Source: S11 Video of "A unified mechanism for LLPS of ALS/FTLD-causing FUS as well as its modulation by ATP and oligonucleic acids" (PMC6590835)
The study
The authors purify the human RNA-binding protein FUS and pieces of it, without tags, and use NMR and differential interference contrast (DIC) microscopy to ask what drives liquid–liquid phase separation and whether ATP, RNA or single-stranded DNA changes it.

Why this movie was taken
It is one of a set in which the C-terminal domain (CTD, residues 371–526: two Arg/Gly-rich regions around a zinc finger) is mixed with different oligonucleic acids. Here zinc was removed so that the zinc finger is unfolded, and a 12-base RNA (UAGUUUGGUGAU) was added at a protein:RNA molar ratio of 1:2. There are no cells: the sample is 50 µl of 20 µM protein in 5 mM sodium phosphate, pH 6.0, with 1 mM MgCl2, at 25 °C. It is a single grey, label-free DIC view; no fluorescent marker is used. The black side bars are outside the image. No clock or scale bar is visible in the frames seen, and frame interval and scale are not stated.

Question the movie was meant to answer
What, if anything, is visible in the solution of this protein piece with this amount of RNA, and how does it behave over time?

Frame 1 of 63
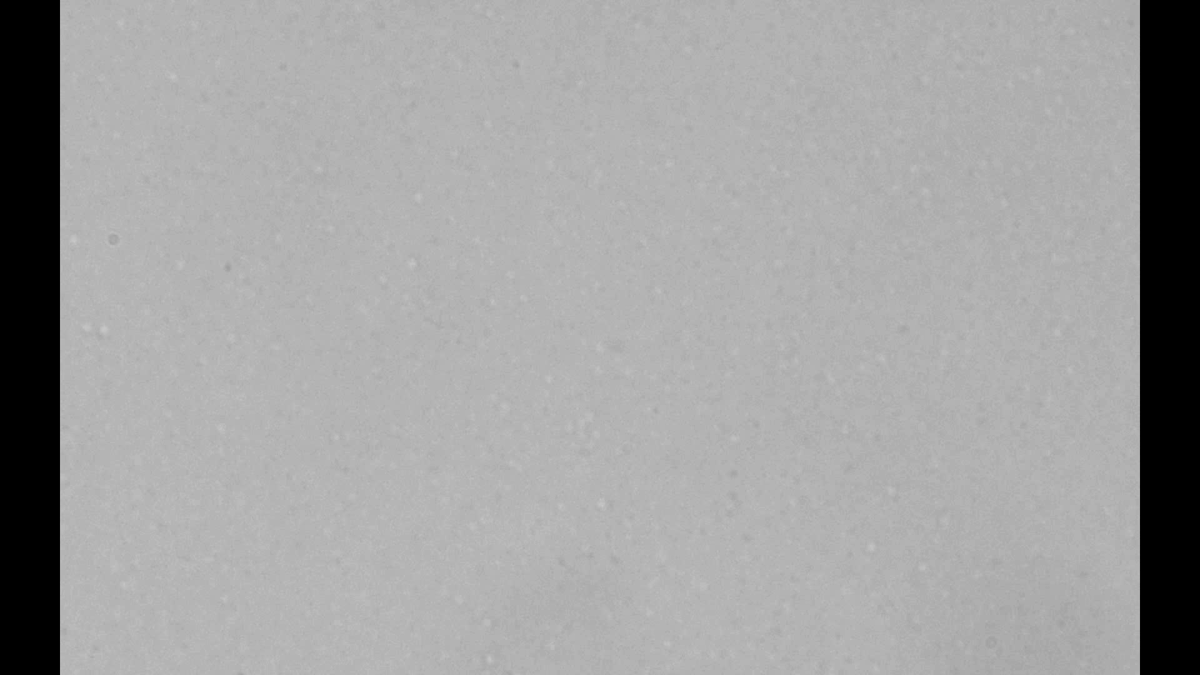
The system is a cell-free mixture of the RNA-binding end of FUS and a short RNA. The CTD carries two flexible, positively charged Arg/Gly-rich stretches flanking a zinc finger, which in its folded form recognises GGU-type sequences like the one in this 12-mer. Without zinc that fold is lost, so binding should rest mainly on arginines contacting RNA phosphates and bases, plus whatever the unfolded segment adds. Because each chain has many such contacts, one RNA can bridge several proteins. In other Arg-rich protein–RNA systems, this cross-linking and charge neutralisation condenses the pair into liquid droplets, while excess RNA coats the protein and dissolves them again. At two RNAs per CTD (40 µM to 20 µM), the experiment asks which side of that balance this pair sits on, and whether a folded zinc finger is needed.

The solution is already not uniform: many tiny, faint specks are scattered through it, roughly two light ones for every dark one, probably because they lie at different focal depths. They are probably small protein–RNA droplets dispersed in dilute solution, but a single label-free frame cannot exclude small aggregates or dust. The most conspicuous round object, with a clear rim near the left edge, is not one of them: it sits at the same place in recordings of other samples, so it belongs to the optics. Motion, fusion or growth would help decide what the specks are.

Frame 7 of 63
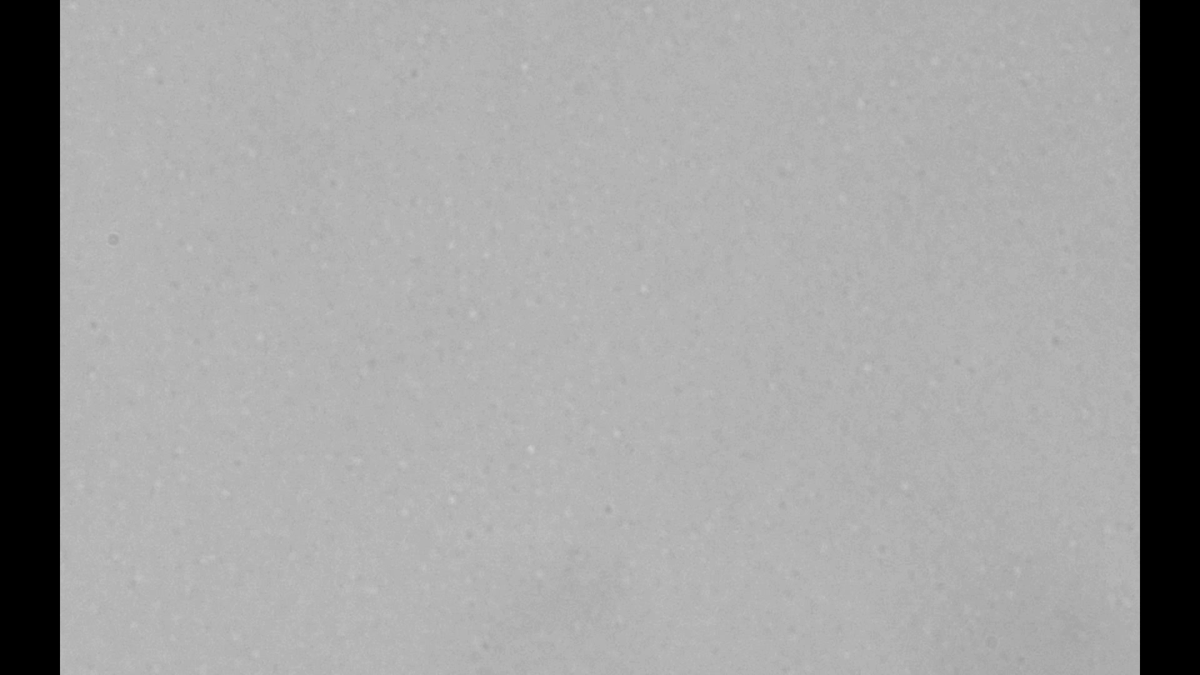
The small particles are freely suspended and moving. Up to frame 5 many can still be traced: roughly a third of the light ones reappear as light specks within about two widths in the next new image, as expected of Brownian motion, with only a slight common drift down the view. Between frames 5 and 7 that continuity breaks. Almost no light speck survives as a light one, yet several, including the brightest, have dark specks almost exactly where they were, while practically none change from dark to light. A small particle can reverse contrast as it crosses focus, so the suspension has probably shifted one way through the focal plane, by shared vertical movement or a change of focus; random vertical wandering should give both changes equally.

The particles have not become clearly larger or more numerous, and no two are seen to merge. If they are CTD–RNA condensates, they are therefore staying small and dispersed on this timescale. Excess RNA might give their surfaces a net negative charge that slows coalescence, but that is a guess. Mobility alone does not distinguish liquid droplets from small solid aggregates.

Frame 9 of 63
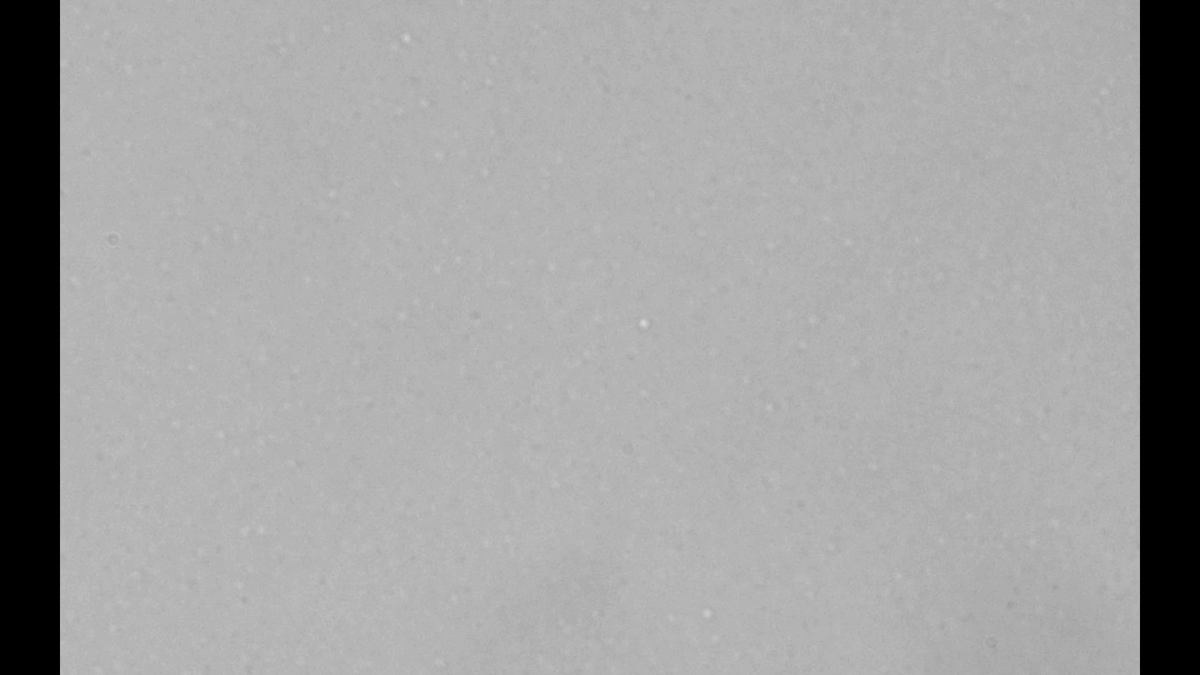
The suspension stays dispersed, with no lasting growth, merging or clumping, but it is probably still passing through the focal plane. In the next new image (most frames here are stored twice) few light specks keep both place and contrast. Some have again been replaced almost on the spot by dark ones, and hardly any dark ones by light. The pattern is therefore lost largely because particles change depth, not necessarily because they travel sideways farther than their spacing. Fewer dark specks show now, about 45 against 61, while light ones are as many as before. A loss on one side of focus only is not evidence of dissolution.

Small size need not mean weak condensation, because material is scarce. Twenty micromolar CTD is only about 0.3 mg/ml; if droplets held a few hundred mg/ml, as in some other protein condensates, even complete condensation would fill roughly 0.1–0.2% of the volume. Sparse particles would then meet rarely, so the absence of visible fusion may reflect few encounters as much as the RNA-charge repulsion guessed earlier. Whether they are liquid remains open.

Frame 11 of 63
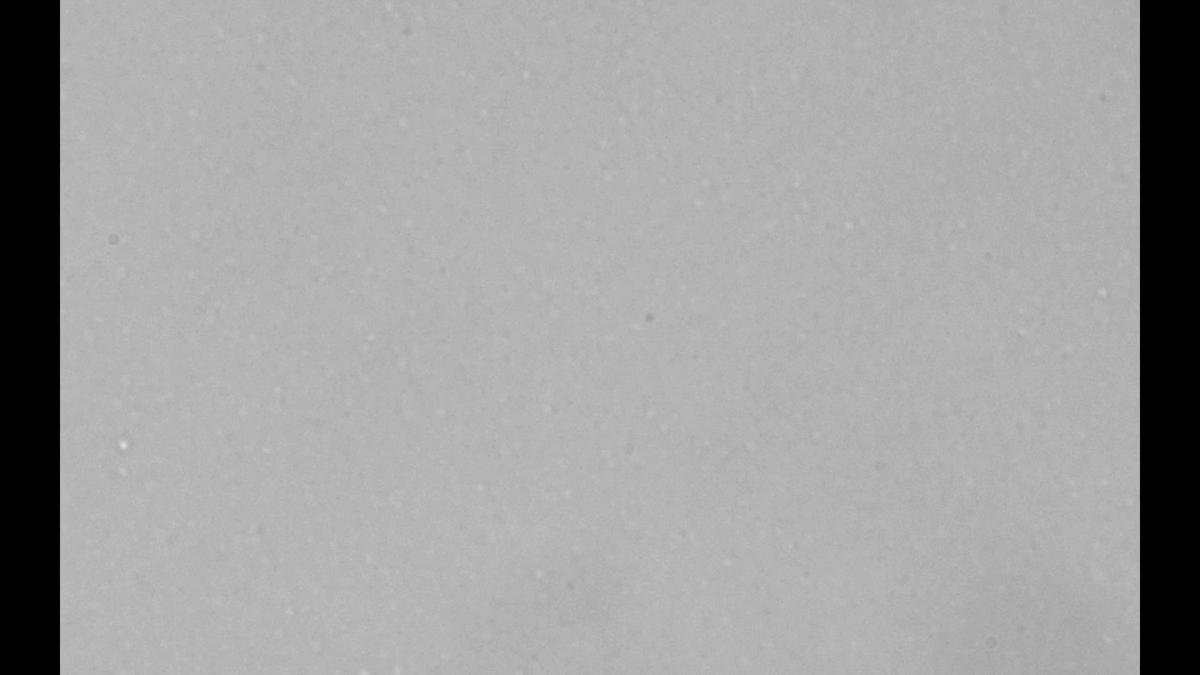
The mixture keeps its small particles dispersed, with no clear gain in size or number and no merging. If they are CTD–RNA condensates, they probably formed before filming and are now coarsening too slowly to see, whether by fusion or by larger droplets drawing material from smaller ones.

Two of the brighter particles in the last view, one near the centre and one near the upper edge, have dark specks within about a width and a half of where they were. They are not exceptions: across the field, light specks are replaced nearby by dark ones many times more often than chance predicts, and the reverse change hardly exceeds chance. This supports the idea that light and dark specks are one population at different depths. It also means the crossing is shared and one-way, as in slow settling or rising, or a drifting focus, rather than each particle wandering up and down at random.

This movie contains no zinc-free CTD without RNA. In other work the CTD alone did not phase-separate under various conditions, while RNA first induced its droplets and then dissolved them (PMC11346406). RNA-driven condensation is therefore the likelier origin of the particles, but these frames do not show it.

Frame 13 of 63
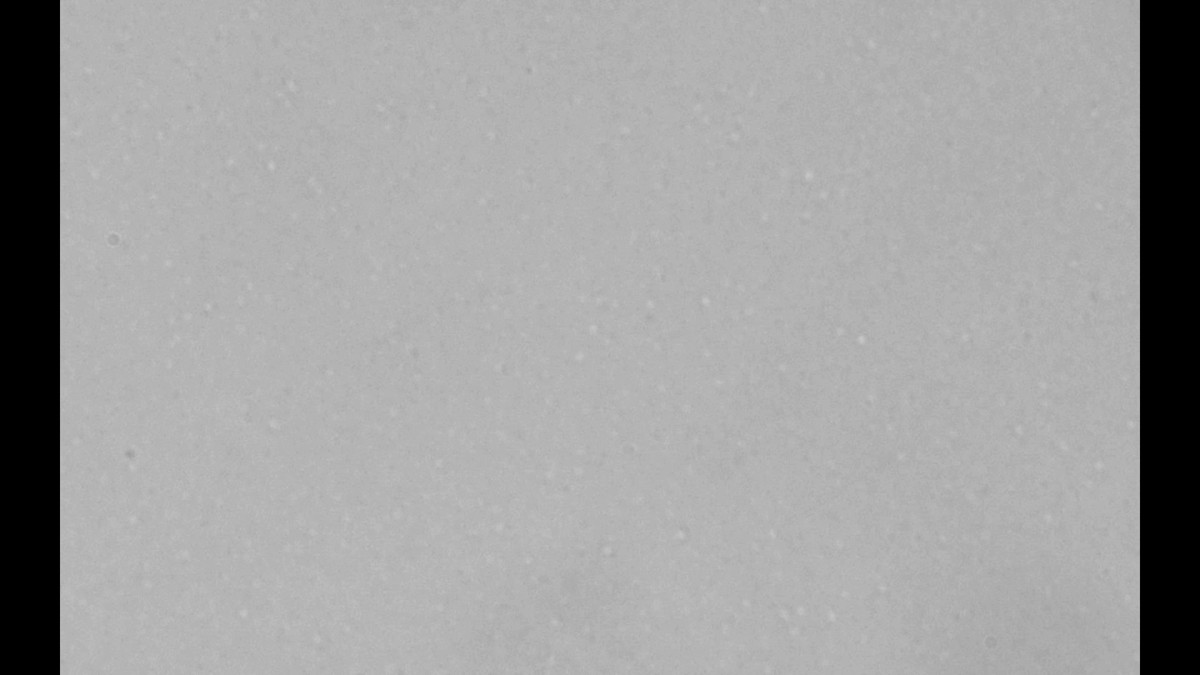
The CTD–RNA mixture remains a suspension of small, separate particles, with no merging, clumping or lasting growth. Slightly more light particles and slightly fewer dark ones are in view, but a change of that size is expected as particles move through the focal plane, so it is not evidence of new condensation.

The brightest particle near the left edge has been replaced by a single dark speck about two widths away. Because this particle was conspicuous and fairly isolated, chance replacement is unlikely, which strengthens the idea that light and dark specks are one population at different depths. Its change runs the same way as those before it, light to dark, and elsewhere in the field this direction again clearly outnumbers chance while the reverse does not. The suspension is therefore probably still moving one way relative to focus.

No layer of particles is building up in this focal plane. Slow settling past it would leave none, and a drifting focus would look the same, so neither the passage nor the missing layer tells us whether the particles are liquid.

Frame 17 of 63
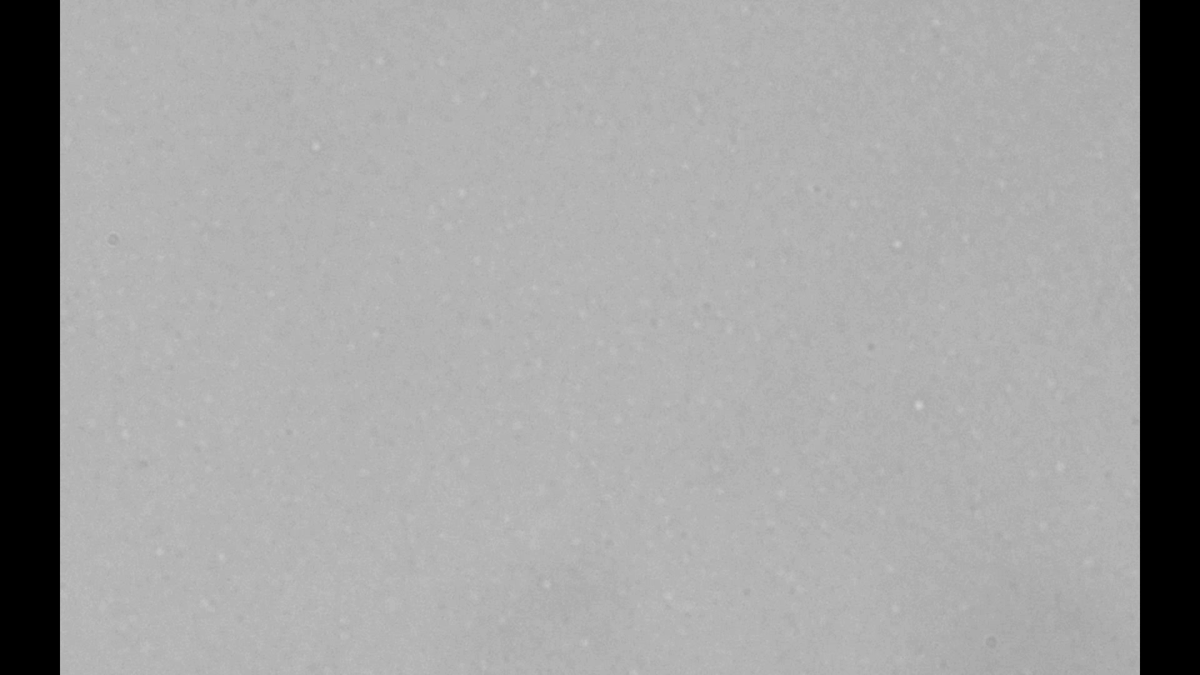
The CTD–RNA mixture is still a suspension of small, separate particles, with no merging, clumping or lasting growth. The one conspicuous newcomer, a bright compact particle right of centre, probably did not just condense: a faint, broad patch lay almost exactly there two frames earlier, as expected of a particle out of focus that then came into the focal plane.

The isolated dark speck near the left edge can be followed through this interval. It shifts by only a few of its own widths and fades, so it is probably leaving focus. Together these two give the sequence of the shared passage: a faint light patch, a bright compact particle, a dark speck, then a fading one. The passage is uneven, because from frame 15 to 17 more light specks than before keep their contrast, which would fit a slower step.

A fading particle is therefore not evidence that excess RNA is dissolving it. Whether the particles are liquid, or depend on RNA, remains unresolved in this movie.

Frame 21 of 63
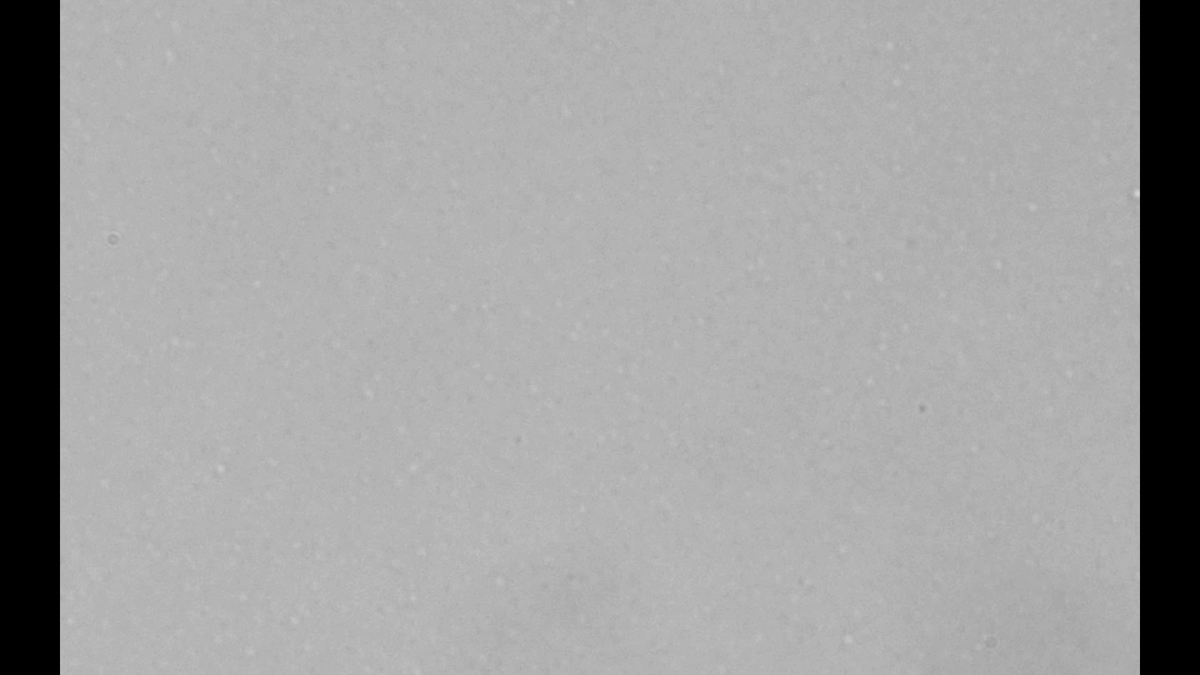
The CTD–RNA mixture remains a suspension of small, separate particles, with no merging, clumping or lasting growth. The bright particle right of centre gives the clearest track so far. It stays bright at first, then appears as a dark speck within about a width and a half of where it was. This is probably one particle crossing the focal plane, so light and dark specks are very likely the same kind of object at different depths, and its darkening is not dissolution. Other light specks darken in place in the same interval and few dark ones brighten, so it is taking part in the one-way passage.

Its small sideways steps go one way and then back, which fits Brownian motion, but one track cannot rule out a slow shared drift. The fainter specks that seem to reshuffle around it need not be faster: being dim, they are probably lost as soon as they leave focus, whereas a strong scatterer stays visible over a greater depth.

A second faint ring near the lower right edge also stays fixed. Like the first, it is in the optics and not a suspended droplet.

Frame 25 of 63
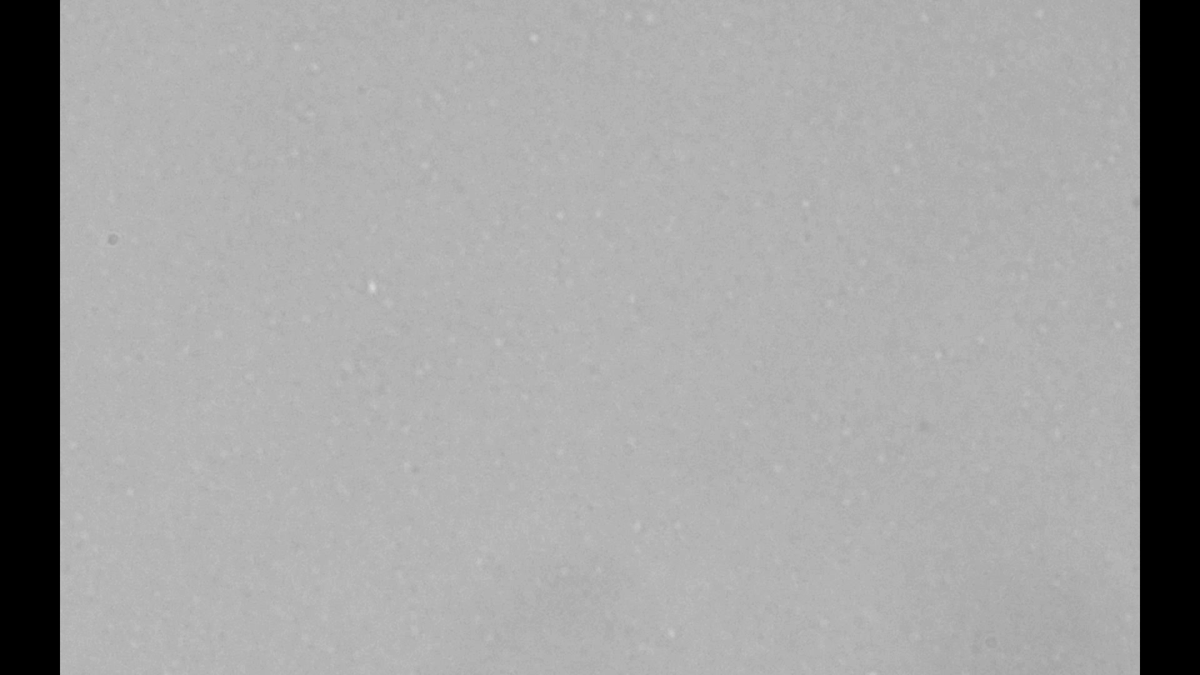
The CTD–RNA mixture remains a suspension of small, separate particles, with no merging, clumping or lasting growth. The particle followed right of centre went from a compact dark speck to a broader, paler patch, then faded further. A droplet swelling and dissolving could look like this, but the particle had already reversed contrast and the rest of the population persists, so it is more likely moving away from focus, as the other particles that darkened before it did.

Its last two in-plane steps are both mainly down the view and add up to about three widths. A random walk often does this, but a slow drift shared by the suspension would too.

A bright, slightly elongated particle left of centre is new in focus. Faint patches lay close to that spot just before, so it probably came into focus rather than condensed. Two particles overlapping along the line of sight could explain its shape; it does not show fusion. Whether the particles are liquid or need RNA remains open.

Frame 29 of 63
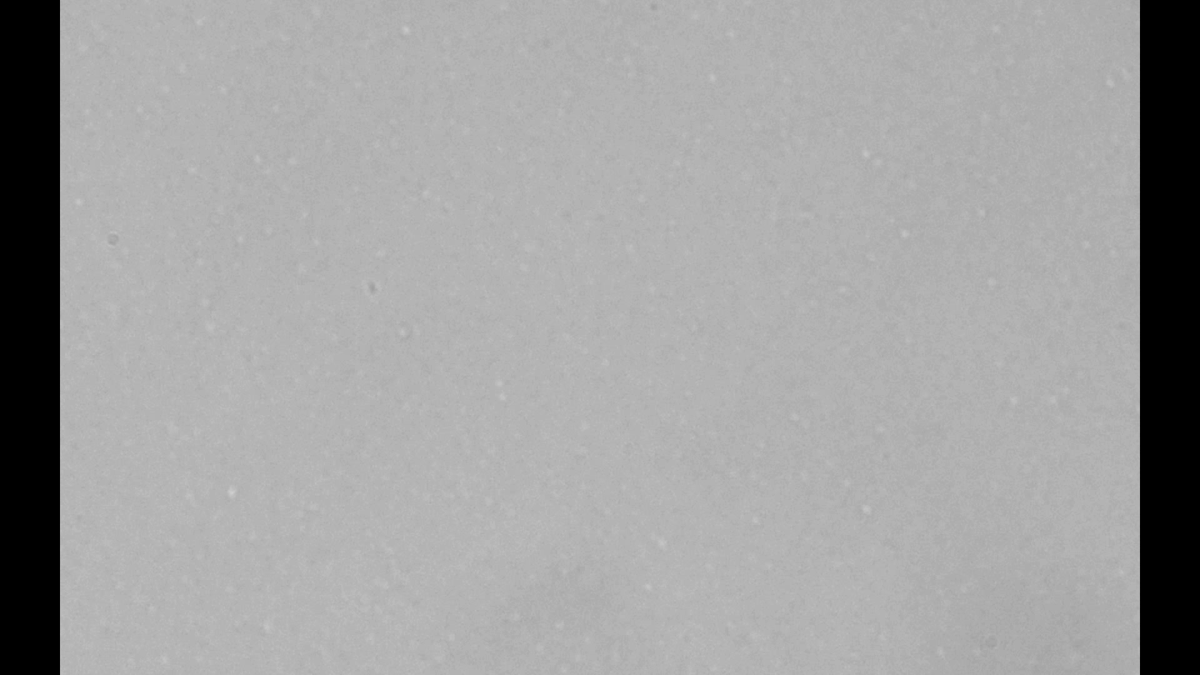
The CTD–RNA mixture remains a suspension of small, separate particles, with no merging, clumping or lasting growth.

The bright, elongated particle left of centre stays within about one particle width throughout, first bright, then bright with a dark edge, and finally a dark speck. It is not alone: a bright particle at the upper edge also becomes dark, and across the field light specks are replaced by dark ones far more often than chance, with almost none changing back. The crossing is therefore probably part of the one-way passage of the suspension through focus, or a focus drift, rather than this particle's own movement, and it is not dissolution. Its small sideways steps still fit Brownian motion.

It still looks slightly elongated when dark. A lasting shape of that kind would fit two adhering particles or an irregular aggregate better than a free liquid droplet, but it is too small to judge. A pale ring appearing nearby is probably a separate particle out of focus; nothing shows a split. The particle followed earlier right of centre can no longer be identified.

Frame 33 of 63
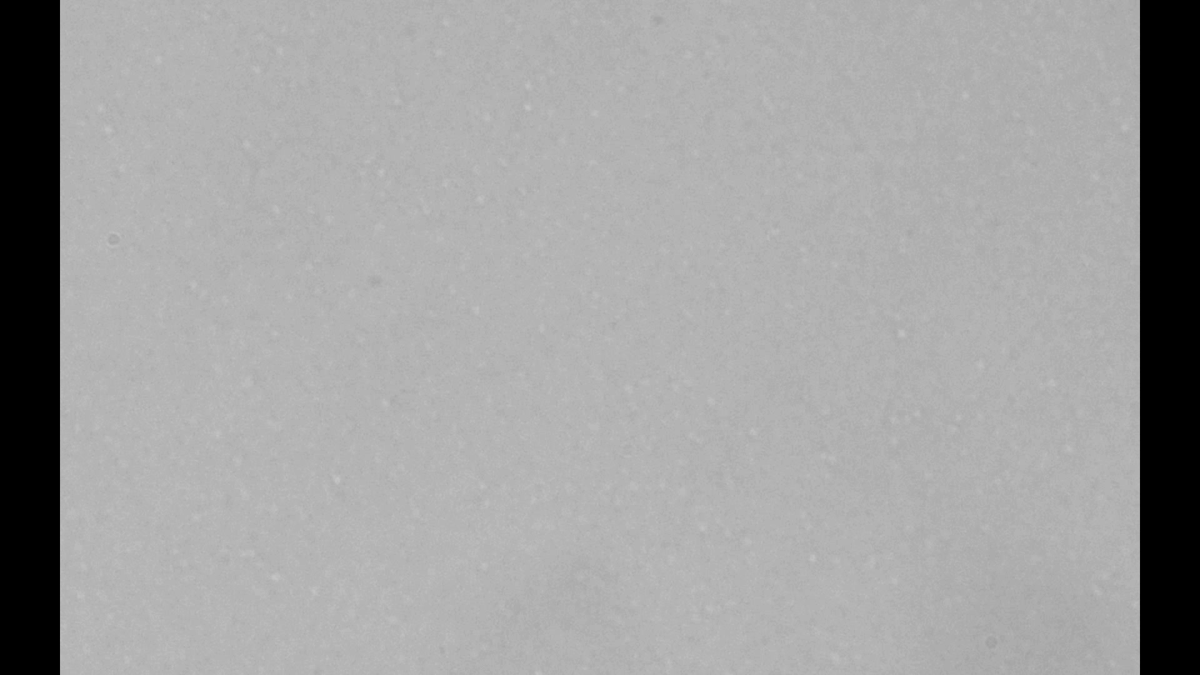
The CTD–RNA mixture remains a suspension of small, separate particles. Light specks are as many as at the start, about 100 in view, with no merging, clumping or lasting growth. Dark specks have become scarce, about 10 against 65 at frame 1. A loss confined to one contrast means one side of focus has emptied or the focus has changed; dissolution by the excess RNA should thin out both kinds.

Two dark particles can be followed. The one left of centre stays within about one and a half particle widths but spreads from a compact dark speck into a broader, paler patch. Another near the upper edge also broadens. Both are probably moving away from focus rather than swelling, in step with the light specks that are still turning dark around them. In the first step they move in opposite vertical directions in the view, as independent Brownian steps would, though two tracks say little about a small shared drift. They are easy to follow probably because they scatter strongly and so stay visible out of focus.

The elongation noted at frame 29 is no longer clear in the blurred patch, so the hint of an adhering pair or aggregate gains no support. Whether the particles are liquid or need RNA remains open.

